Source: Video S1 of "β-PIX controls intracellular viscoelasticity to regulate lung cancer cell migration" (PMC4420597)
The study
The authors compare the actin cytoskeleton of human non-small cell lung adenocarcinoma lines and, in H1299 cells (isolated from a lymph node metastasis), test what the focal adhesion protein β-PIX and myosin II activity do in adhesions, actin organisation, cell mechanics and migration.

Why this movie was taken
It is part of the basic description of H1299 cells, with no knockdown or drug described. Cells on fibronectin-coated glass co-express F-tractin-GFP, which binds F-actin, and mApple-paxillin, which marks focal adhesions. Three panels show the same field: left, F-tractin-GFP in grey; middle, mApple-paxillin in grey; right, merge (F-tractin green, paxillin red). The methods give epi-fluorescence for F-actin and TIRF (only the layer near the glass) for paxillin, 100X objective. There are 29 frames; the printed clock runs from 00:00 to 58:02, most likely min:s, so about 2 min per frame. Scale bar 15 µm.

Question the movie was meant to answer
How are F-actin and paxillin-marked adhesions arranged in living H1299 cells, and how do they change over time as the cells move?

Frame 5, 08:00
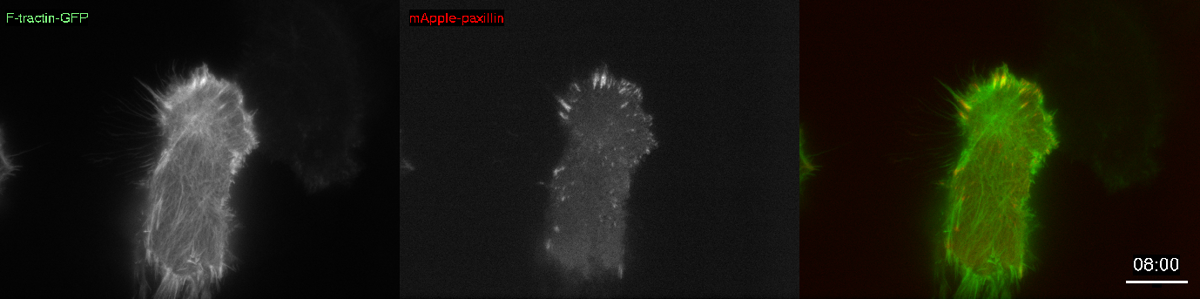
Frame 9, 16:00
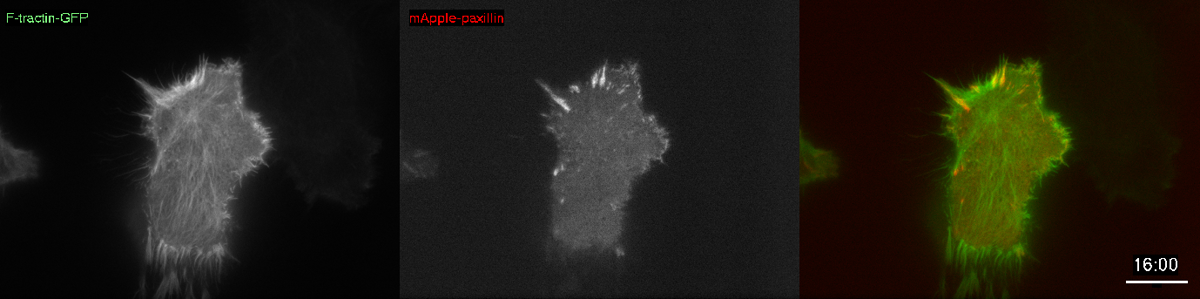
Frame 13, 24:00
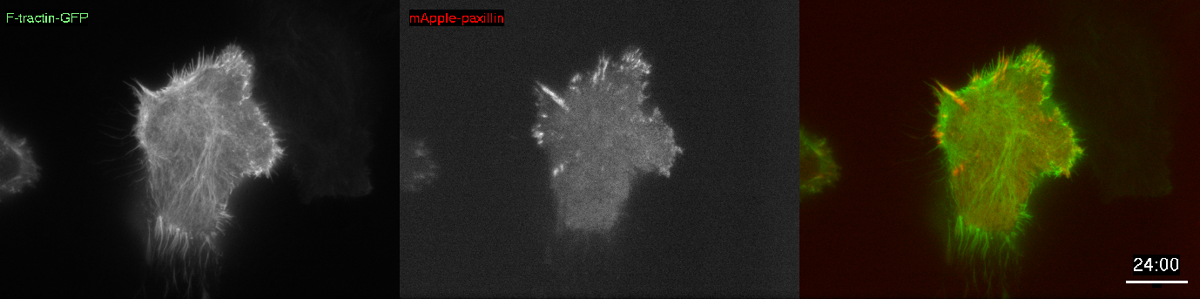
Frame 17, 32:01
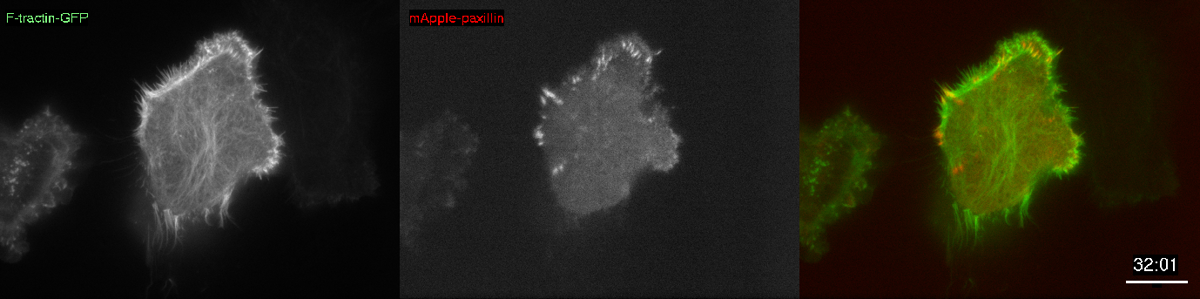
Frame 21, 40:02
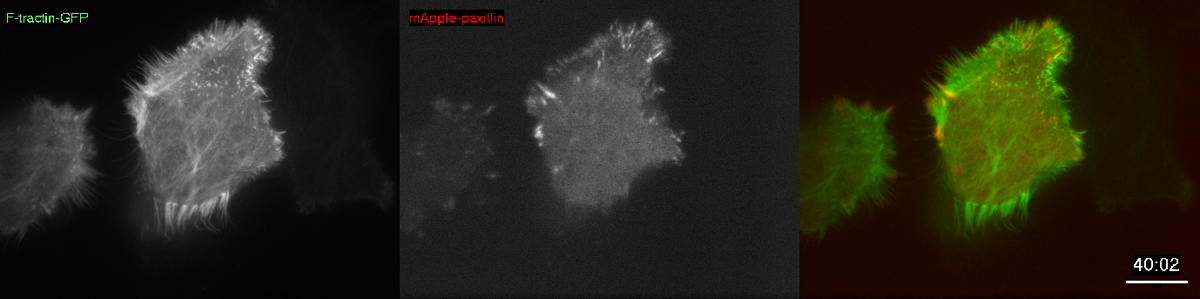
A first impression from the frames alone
F-actin puncta recur in bursts in step with a ragged left flank, perhaps every 6-8 min. Seen: puncta with no clear paxillin partner appear near the left flank at 12:00, again at 20:00, at 26:01-28:02 and weakly at 34:02. At about the same times the flank edge is ragged or knobbly (12:00, 18:00-20:00, 28:02, 34:02). Between bursts the edge is smoother and F-actin-rich (24:00, 30:00-32:01). The notes mention only the 20:00 burst and the later accumulation, so recurrence is new. Known: excitable Ras/PI3K/Rac-actin circuits can pulse on a scale of minutes, and ruffling can feed macropinocytosis. Inference: one local excitable signal may drive both edge ruffling and interior puncta, later becoming sustained behind the front. Only about four events at 2-min sampling, so true periodicity is unproven.

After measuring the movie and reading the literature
Brief actin-dot flares, not tied to ragged edge
In one crawling lung cancer cell, small actin dots rose in number at least twice (possibly three times) before a lasting cluster built up, but these rises had no demonstrable rhythm and no link to how ragged the left edge was.

The first reader proposed that actin dots near the left flank recur every 6-8 min in step with a ragged flank edge, and that one excitable signal drives both.

The tests that this needs came out against it. Flank raggedness at four edge thresholds does not rise with flank dots, in level or in frame-to-frame change, and an earlier roughness measure agreed. No rhythm is detected (p = 0.93), although so few samples could miss one. In none of 45 detector settings does a flank rise stand above both neighbouring frames, although flank maxima at f7, f14, f18 and f20 loosely match the times named.

What survives is smaller. Dots are plainly visible. In the upper and central-right body their number varies more than a Poisson trend allows (p 5e-6). Two rises, at 20:00 and 30:00, are local peaks in 45 of 45 settings; a third, at 38:01, in 30 of 45. The stricter two-neighbour test is met in only 17, 25 and 4 of 45. The 30:00 rise falls in a supposed quiet interval. All this is one cell. Decay is mixed: only the 30:00 rise collapses within one frame (24 to 8); the others decline partly (28 to 15; 45 to 40 to 27), and dots match the next frame above chance in 5 of 13 transitions.

Global focus is unlikely as the sole cause: four sharpness measures do not follow the counts, and a neighbour's dots fall as the central cell's rise. A weak link with actin brightness (rho 0.50, p 0.04) means local height changes remain possible. The layer is uncertain, as Methods say epi-fluorescence and the Fig. 1 legend TIRF. Paxillin is slightly raised at dots in most frames tested, so 'no paxillin partner' is too strong.

A lead that front advance precedes dots by one frame (raw rho 0.73) fell below p 0.05 in only 1 of 12 corrected settings.

The likely reading is ordinary: transient branched-actin or endocytic spots. Cause and identity are untested. The nearest paper I opened, PMC3206032, describes edge-independent actin spots and short-lived central Arp2/3 puncta in U2OS cells on fibronectin; excitable waves in cancer cells are reviewed in PMC12380181. Only the counted rises in one H1299 cell are left as new. The source paper shows this cell in Fig. 1B but does not mention dots. Video S2 has no actin label.

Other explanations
(1) One excitable signal drives flank ruffling and puncta together (reader). For: excitable waves are known in cancer cells. Against: no puncta-roughness correlation, no period, no significant flank bursts. Needed sensors at 2-5 s cannot be had here. About 5%.
(2) Puncta follow front advance by one frame (membrane recovery after spreading). For: raw rho 0.73. Against: after detrending 0.26-0.62, lag-corrected p 0.04-0.70, below 0.05 in 1 of 12 settings. About 20%; compatible with the best explanation.
(3) Local focus or cell-height change reveals puncta. For: epi-fluorescence; weak brightness link (rho 0.50, p 0.04). Against: four sharpness controls and neighbour timing. No z-stack, so it cannot be closed. About 12%.
(4) Small adhesions, podosomes or invadopodia. For: slight paxillin excess, some persistence. Against: no bright paxillin or ring, paxillin spot counts do not track actin puncta. About 10%.

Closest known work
Nearest, opened at passages: PMC3206032. U2OS cells on fibronectin with F-tractin show spontaneous moving actin spots/waves independent of the cell edge in 60% of cells, and short-lived central Arp2/3 puncta not directly colocalised with integrins. Same: probe, substrate, transient edge-independent spots. Different: cell line, TIRF, larger waves (>1.5 um2), and no count of puncta bursts in the passages read. Left as new: only the count of repeated rises in one H1299 cell.
PMC12380181, opened at passages: review of signalling/actin waves in cancer and other cells; same proposed mechanism, no H1299 case in the passages read.
Abstract only: PMC4370635 (EGF/ARF6 ventral rosettes, MDA-MB-231), PMC5902610 (recurrent circular dorsal ruffles), PMC5943408 (clathrin-independent endocytic sites with actin, about 60 s), PMC6220176 (protrusion coupled to ERK pulses).

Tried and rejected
Flank raggedness by two methods: no positive same-frame coupling; the row-wise one is unreliable near filopodia and the neighbour. Rim actin vs flank puncta: rho 0.15, p 0.57; its largest value in a lag scan was 0.57 at lag -2, uncorrected and not pursued. Periodicity. Flank burst significance: 0/45. Front advance leading puncta: 1 of 12 settings below p 0.05. My first wording that flares vanish within a frame: withdrawn, true of 1 of 3. Global focus as sole cause. Channel misregistration: at most 0.5 px. A check mask leaked into the neighbour at f19 and f25-29; later calls exclude it. Nine literature searches found no H1299 actin-burst paper; open titles/abstracts only. Not runnable: faster sampling, sensors, z-stacks, more cells.

